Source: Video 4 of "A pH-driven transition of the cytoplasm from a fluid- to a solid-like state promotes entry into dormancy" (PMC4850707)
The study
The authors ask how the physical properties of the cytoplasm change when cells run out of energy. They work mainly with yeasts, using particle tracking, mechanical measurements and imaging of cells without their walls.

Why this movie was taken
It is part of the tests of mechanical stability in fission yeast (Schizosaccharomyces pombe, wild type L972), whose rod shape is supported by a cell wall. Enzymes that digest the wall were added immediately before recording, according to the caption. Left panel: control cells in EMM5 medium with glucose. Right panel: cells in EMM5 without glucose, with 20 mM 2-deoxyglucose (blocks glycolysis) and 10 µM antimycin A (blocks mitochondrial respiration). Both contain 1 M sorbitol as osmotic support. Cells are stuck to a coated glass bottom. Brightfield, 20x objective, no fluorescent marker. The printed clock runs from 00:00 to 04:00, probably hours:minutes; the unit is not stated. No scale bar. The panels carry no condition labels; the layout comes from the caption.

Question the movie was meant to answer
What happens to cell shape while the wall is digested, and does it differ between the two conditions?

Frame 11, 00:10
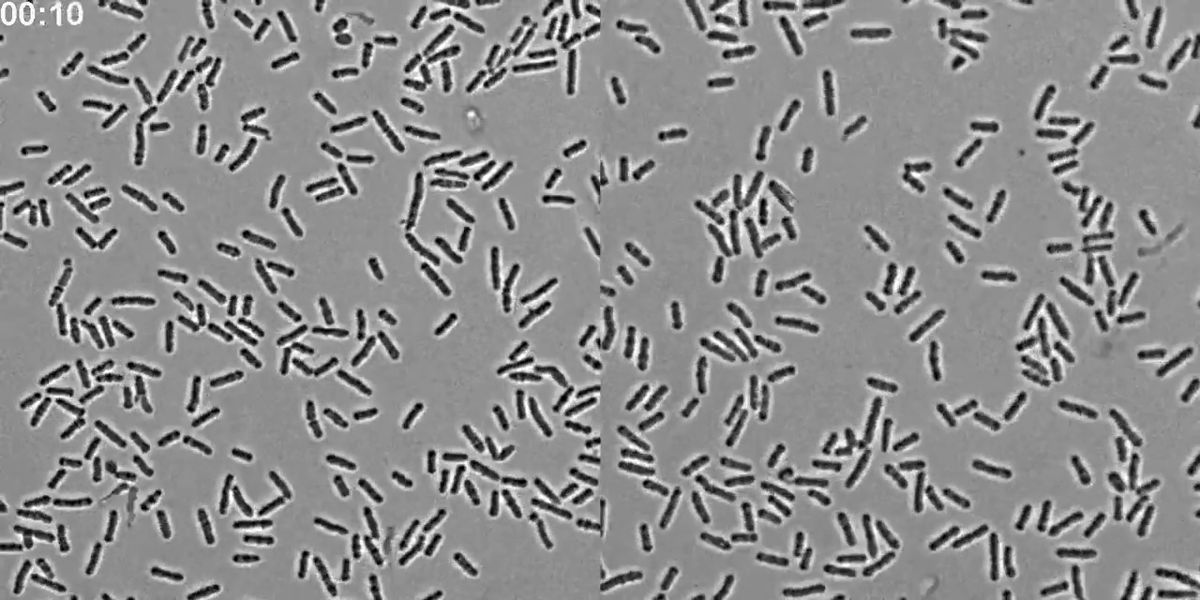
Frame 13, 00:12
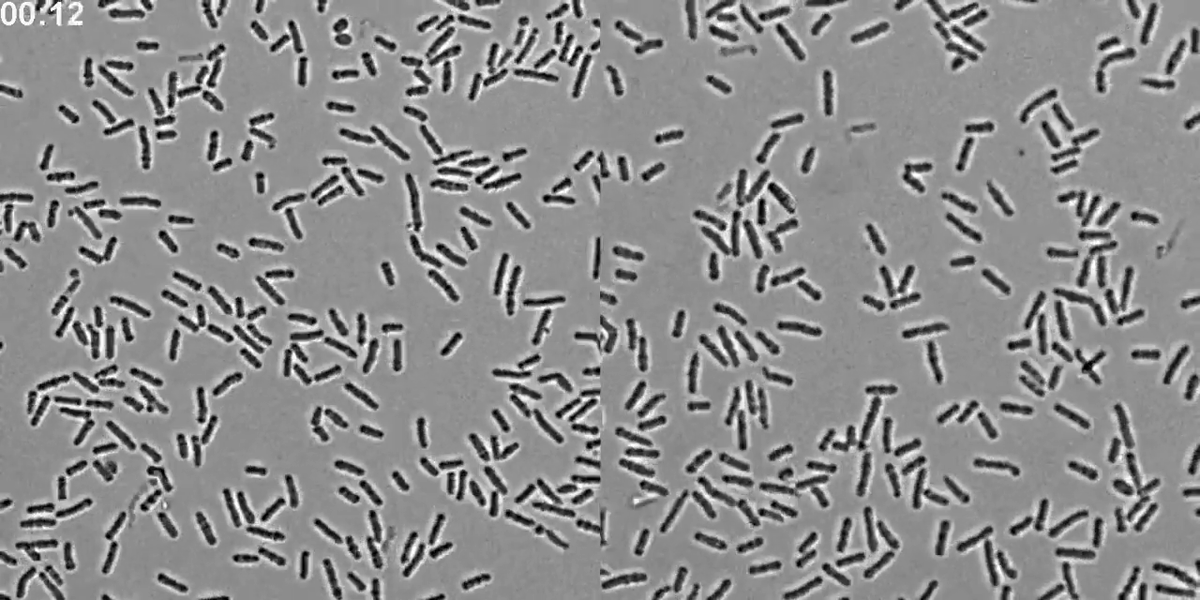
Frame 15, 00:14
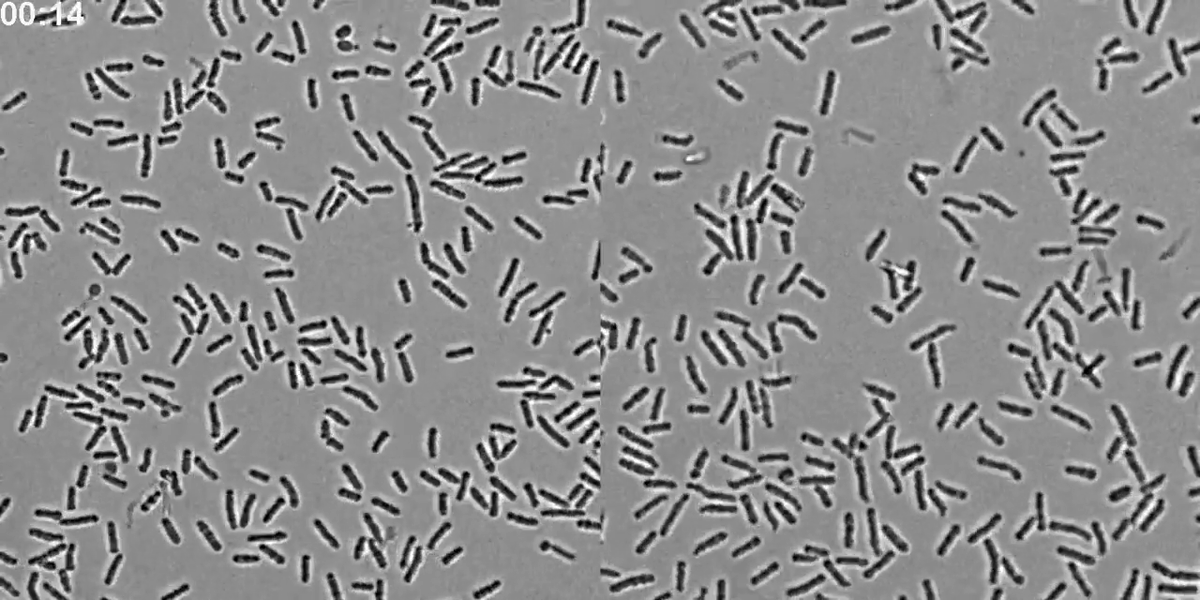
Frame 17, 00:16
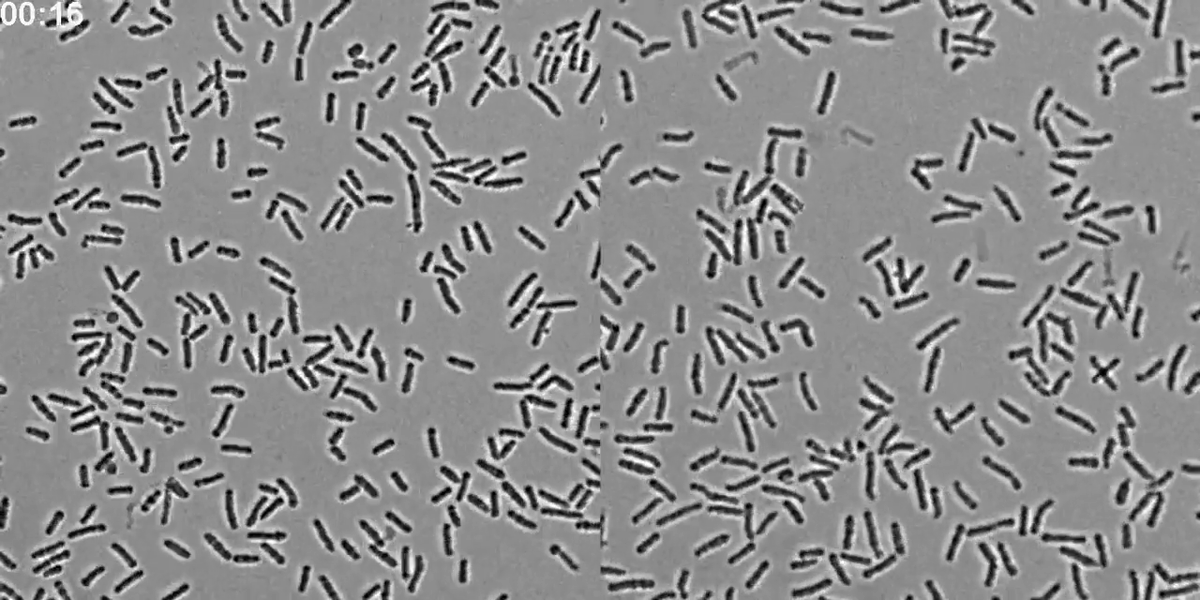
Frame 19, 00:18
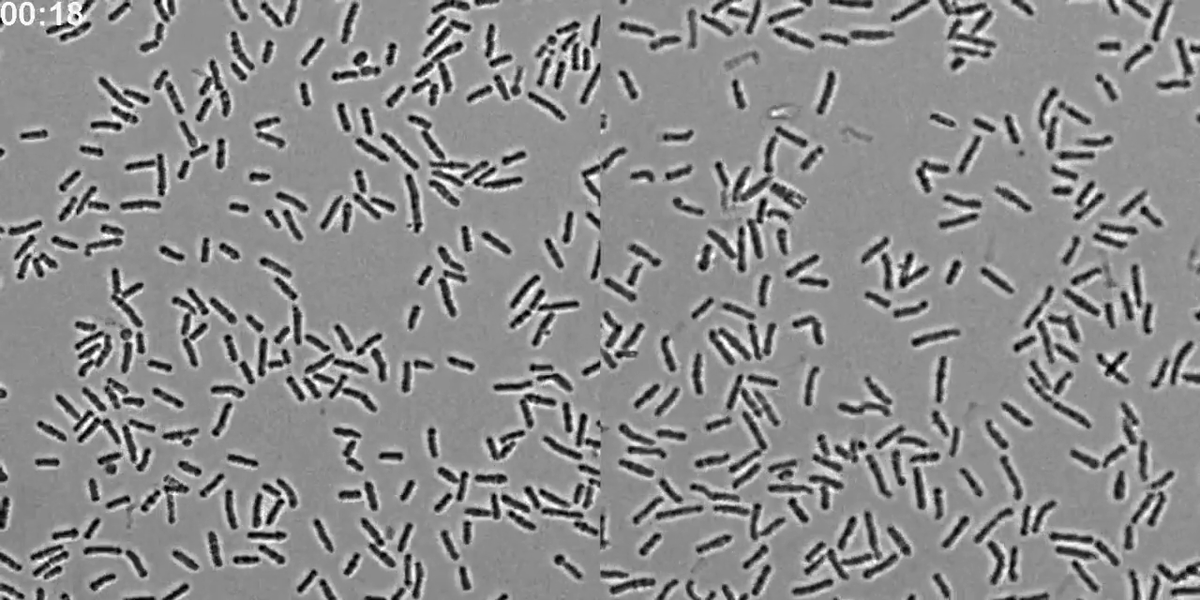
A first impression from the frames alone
Energy-depleted walls seem to give way earlier and more synchronously than fed walls. Seen: dozens of starved rods lengthen abruptly and slim between about 00:10 and 00:17, then the wave stops. At that time nearly all fed cells are still blunt rods, and their conversion spreads over more than an hour from about 00:41. Known: an energised cell can synthesise glucan and respond to wall damage, and this needs nucleotide sugars and ATP. Inference: fed cells may repair the wall while it is digested, so energy loss could affect wall failure as well as cytoplasmic rheology. The burst also argues against slower digestion as the reason starved cells stay rods. Alternatively, fed walls may be breached equally early but show nothing until the contents move, or enzyme activity may differ between the media.

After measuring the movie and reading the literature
Starved yeast leave their walls in one burst
In one recording of yeast whose walls are being digested, 43 of 119 tracked starved cells lengthened suddenly, all between about 11 and 18 minutes, while fed cells mostly changed length half an hour or more later; whether starved walls really open earlier was not tested.

Fission yeast are rods because a wall holds them. Here the wall is digested in fed cells (left) and in cells whose energy supply is blocked (right). The first reader saw starved rods lengthen together while fed cells changed much later, and proposed that starved walls fail earlier. The deciding tests, a wall stain over time, starved cells without enzyme, and fed cells with wall synthesis blocked, are not available. The cause is therefore untested.

The wave is real in this one field. Of 119 tracked starved cells, 43 lengthened by 12% or more, all between frames 12 and 19 (minutes 11 to 18), and none shortened. The midpoint is frame 13.2. Not every cell joins: 27 of 47 followed across the wave lengthened by more than 8%. Many tracks are lost as cells move, so the end of the wave rests mainly on the population value, flat after frame 17. Pale empty sheaths appear; I infer rods sliding partly out of walls. Fed cells differ: 3% changed length by frame 19 and 30% by frame 40, and rounding continues past two hours.

Earlier wall failure is not shown. Both panels come loose from the glass within about two minutes of each other, and width falls in the same minutes, midpoint frame 14.7 fed and 14.4 starved, in 50 of 73 fed and 37 of 47 starved cells. I hoped this would mark shared wall loss, but the control did not clear it: three fed rods that never rounded also narrowed, by 1, 3 and 7%, and contrast drifts in both panels. The thinning may be optical. Also against a shared opening, the few fed cells that open early round up, so most fed cells may open later.

Other movies point both ways. In Video 6 about 8 sheaths appear between 35 and 45 minutes among about 18 starved cells (by eye), so onset varies about threefold between runs. In Video 5 at pH 7.4, about 20 tip blebs show by frame 39 (by eye) although rounding takes hours. Those cells carry DNP, so energy-dependent repair stays possible, at 0.15; glucose, handling and well differences are confounded with it.

The source paper reports starved rods leaving sheaths and loss of wall stain at the end, with roundness plotted only at start and end. Heimlicher et al. saw solid cells leave 2 to 4 minutes later, not earlier. What is new is only the timing contrast, in one field each.

Verdict: the burst is confirmed and argues against slow digestion keeping these starved cells rod-shaped. Earlier wall failure remains open.

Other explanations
(1) Fed cells open later because they repair or keep a supporting layer using ATP. For: fed change is late and broad; the inhibited fields (Video 4 right, both Video 5 panels) respond early after enzyme. Against: loosening and width drop coincide; no wall marker; one fed field. Inferred only. 0.2. (2) Fed cells open later for other reasons: glucose in the medium affecting the enzymes, the 2 h pre-depletion and handling, well or mixing differences, buffer (caption says EMM5, Methods phosphate buffer for energy depletion). For: two energy-depleted runs differ about threefold in latency. Fig. 5-S7 tests pH only. 0.3. (3) Energy loss alone, without enzyme, causes the lengthening. Against: length/width flat from f1 to f11 after a 2 h depletion stated by the authors. No enzyme-free starved movie to test it. 0.05. (4) Focus or compression artefact for the burst. Against: tracked lengthening in one panel only. 0.05. For the fed thinning alone an optical cause is about 0.4.

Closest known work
Nearest opened: PMC6857596 (Heimlicher et al. 2019, relevant passages). Same: growing fission yeast squeeze out through a small opening and round at once, long-starved cells slip out of wall shells as solid cylinders, seen live. Differs: starvation for days, and the solid cells leave 2-4 min LATER. PMC4850707 (source, opened): energy-depleted rods leave sheaths; no onset comparison. Left as new: only the timing contrast in Video 4 (starved burst at 11-18 min against a fed change spread over more than an hour), from one field each. PMC3240611 (abstract only): spheroplast protocol. PMC4560923 (abstract only): budding yeast responses to zymolyase; no energy depletion.

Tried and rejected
Came out against the reading: tracing fed rods that never convert as a width control (a check gave one clean rod; the wider trace in a check gave three, narrowing 1-7%), so thinning is no longer used as proof of wall loss. First segmentation dropped bent starved cells through a solidity filter; replaced. A slower version returned nothing. Frame difference mainly measures cell motion. Decorrelation is unusable in Videos 5 and 6 because of focus jumps and sparse cells. The C-shaped object varied too much in area (136-217 px) to serve as a focus control. Moment-based width gives wider intervals (fed f15.9, 14.7-17.4; starved f17.4, 15.3-21.1). Literature searches found no direct test of energy depletion on digestion onset.

